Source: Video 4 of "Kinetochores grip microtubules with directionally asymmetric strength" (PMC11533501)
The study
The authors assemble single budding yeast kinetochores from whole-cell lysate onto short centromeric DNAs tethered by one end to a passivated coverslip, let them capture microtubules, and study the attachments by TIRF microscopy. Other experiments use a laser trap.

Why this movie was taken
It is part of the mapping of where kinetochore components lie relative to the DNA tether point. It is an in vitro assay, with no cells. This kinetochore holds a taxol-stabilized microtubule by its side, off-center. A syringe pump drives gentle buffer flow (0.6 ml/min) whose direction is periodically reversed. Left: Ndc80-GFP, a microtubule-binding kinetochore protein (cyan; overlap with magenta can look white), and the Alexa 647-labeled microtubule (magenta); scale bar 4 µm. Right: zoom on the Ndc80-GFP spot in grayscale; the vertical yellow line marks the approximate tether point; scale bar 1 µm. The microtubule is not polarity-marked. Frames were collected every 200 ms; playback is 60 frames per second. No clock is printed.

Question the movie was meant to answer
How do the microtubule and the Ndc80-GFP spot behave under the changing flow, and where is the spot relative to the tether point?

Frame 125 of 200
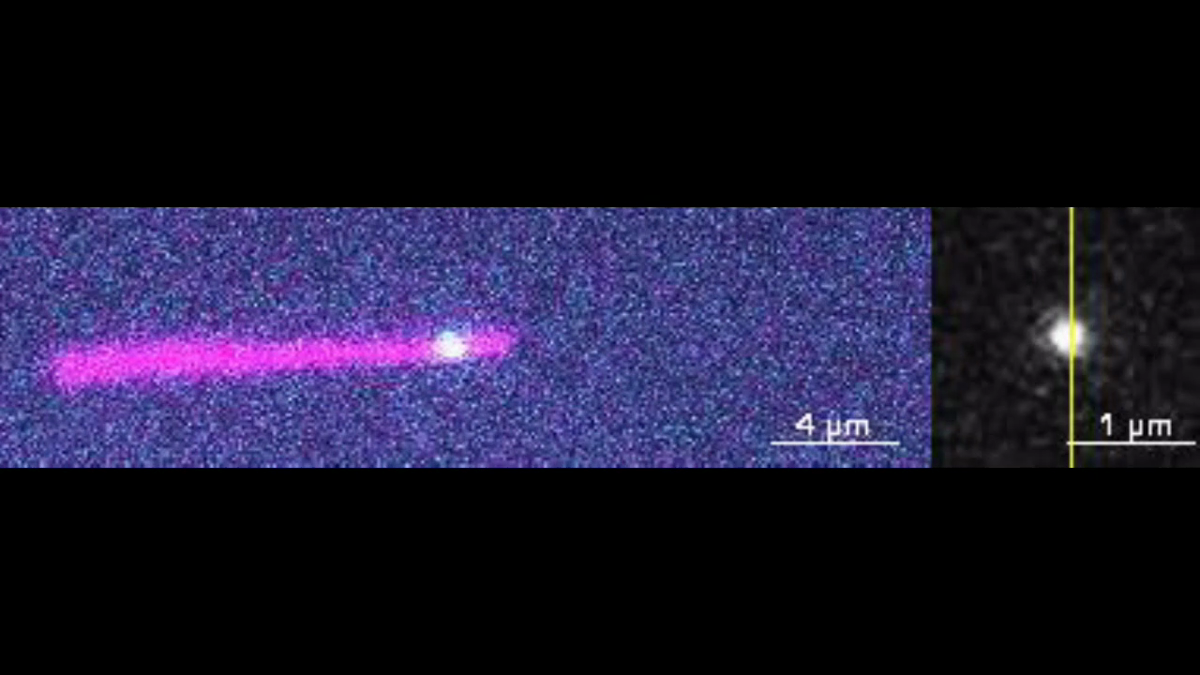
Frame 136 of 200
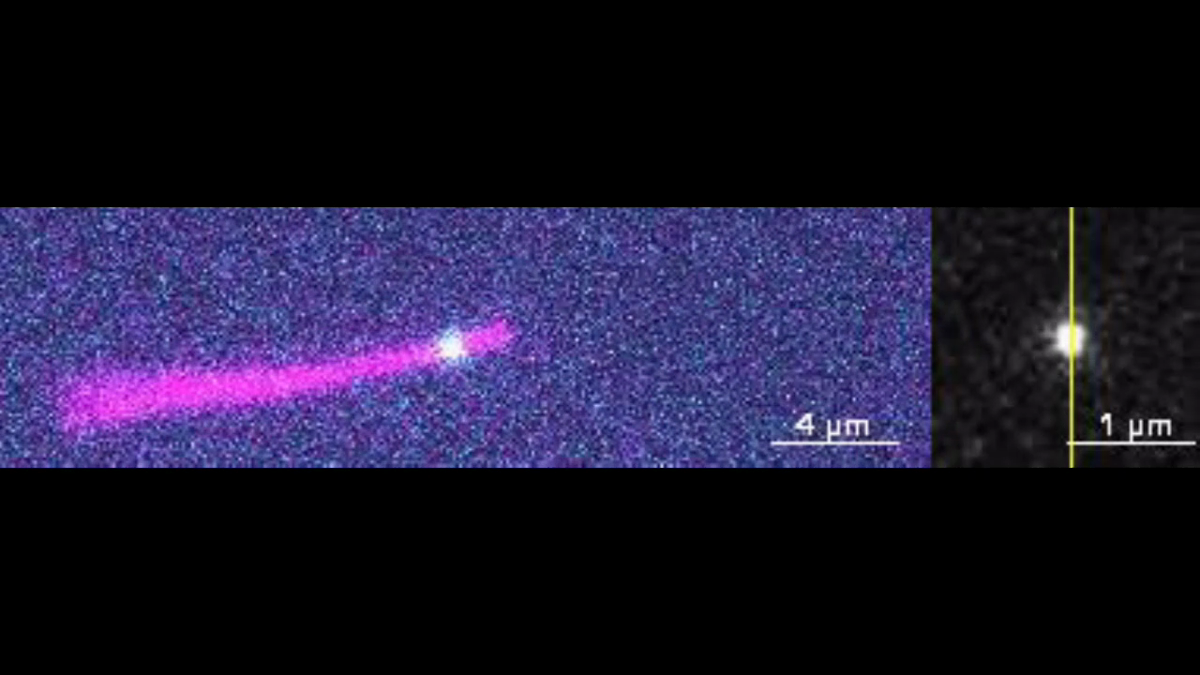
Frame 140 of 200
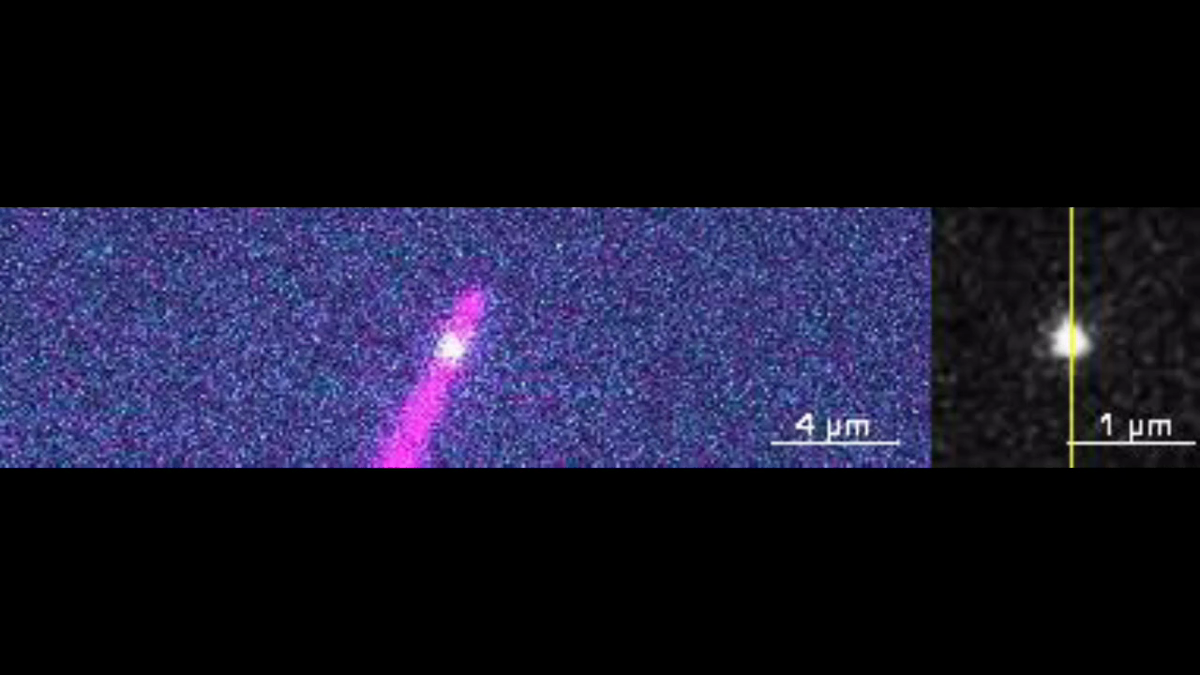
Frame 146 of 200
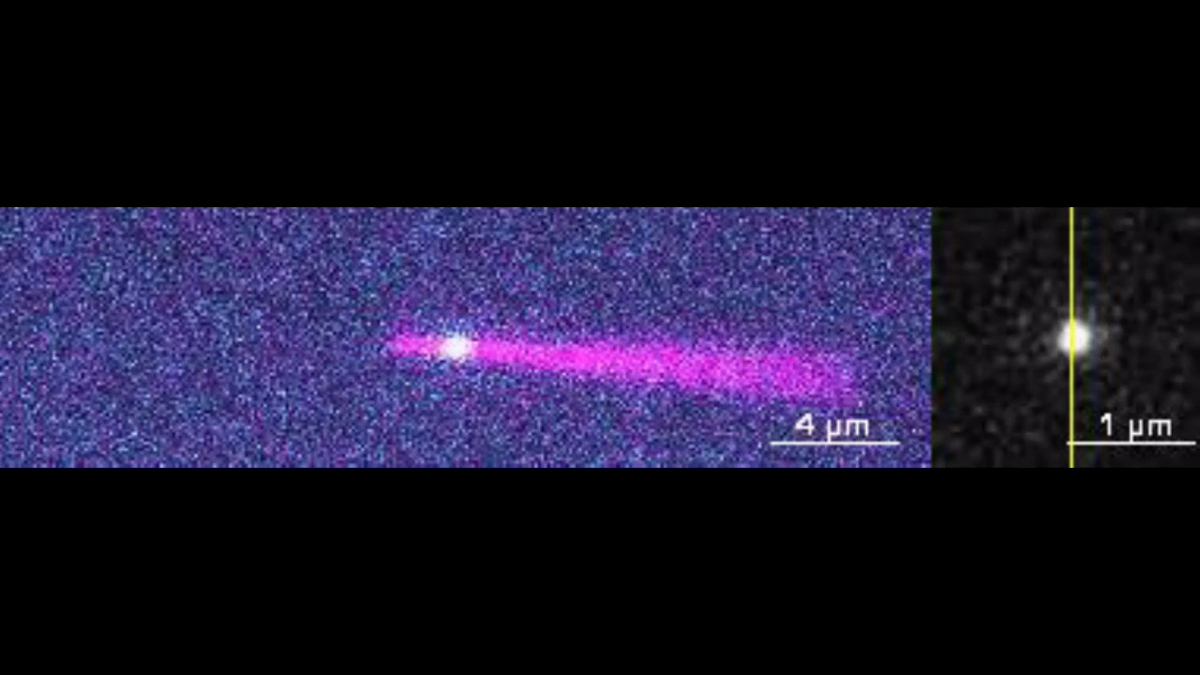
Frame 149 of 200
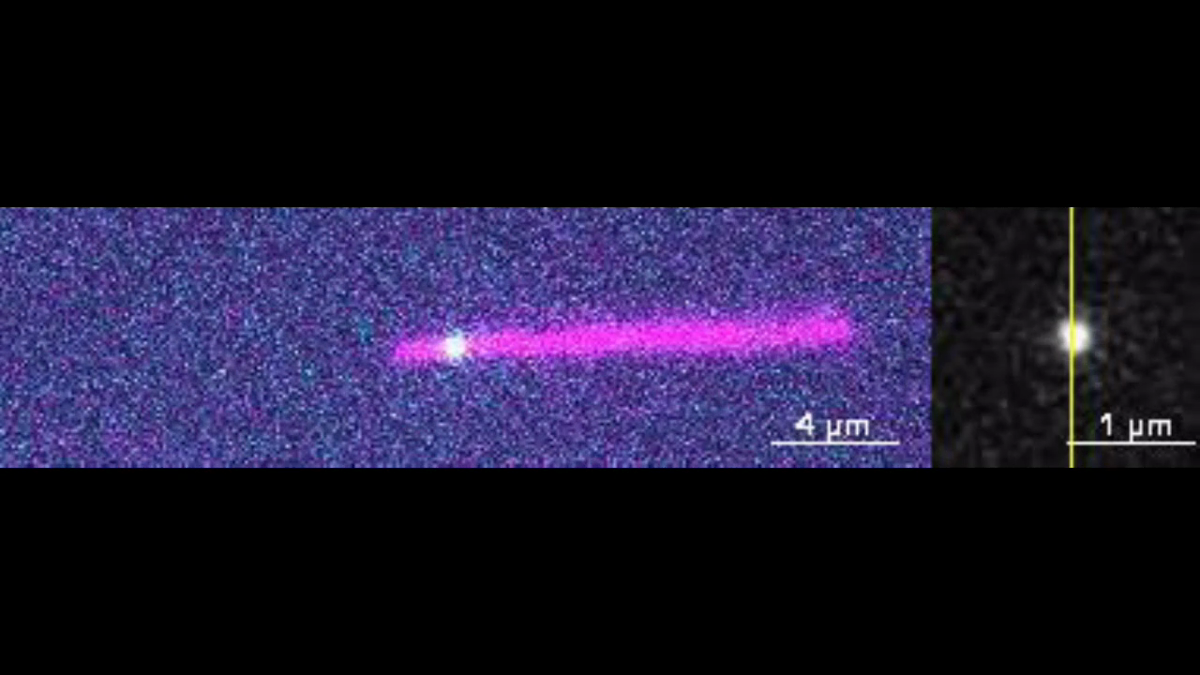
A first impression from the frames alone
The tether-to-Ndc80 offset follows the lattice's direction, not the net drag. Seen: by the measurements in notes 14-15, Ndc80-GFP was still about 20 nm on its old side when the long arm stood about 65° off axis (frame 140). It was then displaced about 25 nm toward the arm as the arm passed broadside, and lay on the new downstream side by frame 143. Inference: this weakens the drag explanation in note 15. Drag on an arm still pointing upstream pushes toward the pivot. On a freely turning broadside arm, the net force on the pivot points downstream, not along the arm. A purely drag-stretched tether should therefore have put the spot downstream before the arm came round. An offset that turns with the lattice instead suggests that Ndc80 and the tether-linked part of the kinetochore keep a partly fixed arrangement along the microtubule, with the swivel nearer the DNA. Established: Ndc80 binds the lattice with a defined polarity and tilt, so a side-bound kinetochore could hold such an arrangement. Part of the offset in steady flow would then report molecular geometry, not stretch. Main caution: the shift is about 25 nm in one flip, and microtubule signal leaking into the GFP channel could bias the centroid toward the long arm.

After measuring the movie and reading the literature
Kinetochore spot turned with microtubule in one flip
In the one flip slow enough to follow, out of five, the glowing protein of one side-held kinetochore stayed displaced from its anchor along the microtubule's long arm instead of pointing downstream, as if kinetochore and microtubule turned as one unit.

Yeast kinetochores were built on short DNAs tethered to glass; one held a long microtubule by its side. When flow reversed, the long arm swung round. Is the Ndc80-GFP spot displaced from its anchor because flow drags it there, or because it sits at a set place along the microtubule?

What cannot be tested comes first. This is one kinetochore and five flips, of which one, flip 4, is slow enough to decide. There is no other side-attached movie with flow, no polarity mark, no surface fiducial and no DNA channel.

The observation is real. In steady flow the spot lies 27 nm (zoom bar) to one side or the other, with under 6 nm scatter. During flip 4 it is still 16-18 nm on the old side at frames 139-140, 24-28 nm toward the arm as it passes broadside, and on the new side by 143. A vector of unchanged length fixed to the microtubule fits with nothing adjusted (chi2 19.4 zoom, 18.4 left, 18 coordinates). A spot always downstream fails (423, 98.7), as does a best-timed jump (139, 36.8). The sideways coordinate alone rejects a shift confined to the flow axis in both panels. Flow was probably strong: the rotation implies about 16-33 um/s. No bleed-through is visible.

So in this flip drag alone did not set the direction. That a stiff kinetochore-microtubule unit turns on a swivel near the DNA is inference. Ndc80 polarity is untested, and a second, unseen surface contact would look the same.

Against wider claims: flip 5 agrees in the zoom (15.5 vs 39.2) but not in the left panel (21.1 vs 11.6); flips 1-3 have too few frames, and flip 3 slightly favors a jump in both. Small steady wobbles were not followed. The left panel allows a drag part of 17±7.6 of 54 nm. The end-attached kinetochore of Video 3 leans, noisily, toward drag, and Video 2 failed its fiducial control.

The panels disagree on size, 27 versus 54 nm; noise grain suggests the zoom bar is wrong and the true offset is 45-54 nm. Directions are unaffected.

The paper states that kinetochores reorient with their microtubules and draws them turning about the tether. It omits reorientation frames from its averages and plots only axial position, as does the later methods paper. What is left as new is one mid-flip path that agrees with that assumption.

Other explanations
1. Flow-drag on a flexible tether sets the direction. For: sub-piconewton drag exists (paper); Video 3 leans this way; left panel allows up to a third. Against: chi2 423/98.7, or 139/36.8 with a free switch frame; y alone 92.8/27.9. About 5% as sole cause in flip 4.
2. A second, unlabeled surface contact some 30-50 nm along the lattice is the pivot. For: the tether is only inferred from midpoints, so any rigid pivot gives this path. Against: no direct sign; authors place Ndc80-GFP at the rotation axis. About 15-20%; not testable here.
3. Lattice-following plus a minor flexible, drag-aligned part. For: left-panel mix. Against: zoom mix -0.2±2.0 nm. About 20%.
4. Microtubule bleed-through. Against: separate lasers and cameras, no asymmetry along the arm. About 3%.
5. Brief stage motion. For: no fixed spot in view under flow. Against: four-frame y excursion with the predicted x course. About 5%.
6. GFP dipole/defocus bias turning with the lattice. Against: spot width and amplitude steady through the flip. About 5%.

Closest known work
Nearest, opened: PMC11533501 (source). Same: assay, movie, and the statement that the kinetochore reorients with the microtubule about the tether. Differs: omits reorientation frames from averages and the sideways coordinate. What is left as new: the two-dimensional mid-flip path of one side-attached kinetochore, tested against drag direction, for 1 of 5 flips.
PMC12833015 (2026 methods paper), opened by passages: same flip-flop assay, same statement, same exclusion of reorientation intervals; no lattice-versus-drag test.
PMC5050023 (human kinetochores are swivel joints), opened by passages: outer kinetochore swivels about the inner kinetochore, with little stretch; in human cells, without flow.
PMC9675032 and PMC12407084, abstracts only: Ndc80 stiffness and direction-dependent sliding.
PMC11670650 (commentary): not available.

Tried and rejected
Against or uninformative:
- Per-flip test: flip 3 prefers a jump in both panels; flips 1, 2, 5 prefer it in the left panel; flips 1-3 have too few frames.
- All non-flip-4 off-axis frames: slope 23.1±4.6 zoom, 2±16 left.
- Steady wobble: 4.9±6.8; -4.8±12.7 within plateaus zoom, 22±45 left; expected 27 zoom.
- Left-panel angle lag: shifting by one frame is barely worse one way (18.4 vs 18.9; 32.2 the other), so the lag test rests on the zoom (19.4 vs 34.4, 53.6).
- Video 3, four mid-flip frames, 8 coordinates: zoom lattice 12.4, drag 4.6, no offset 7.3; left 9.4, 6.6, 8.8. Nine frames: zoom 19.5, 9.3, 14.8; left 16.9, 14.9, 20.6. Off-axis slope 17±13 zoom, 31±13 left. Noise 31-40 nm; arm partly out of the imaging plane.
- Video 2: axial 0.07±0.14 px, sideways -0.51 px; the unattached fiducial itself gave 0.39 px axial (p 0.009), so unusable.
- Video 1: viewed only.
Checks: no duplicated frames in Video 4. A check ran out of memory; rerun as 29.

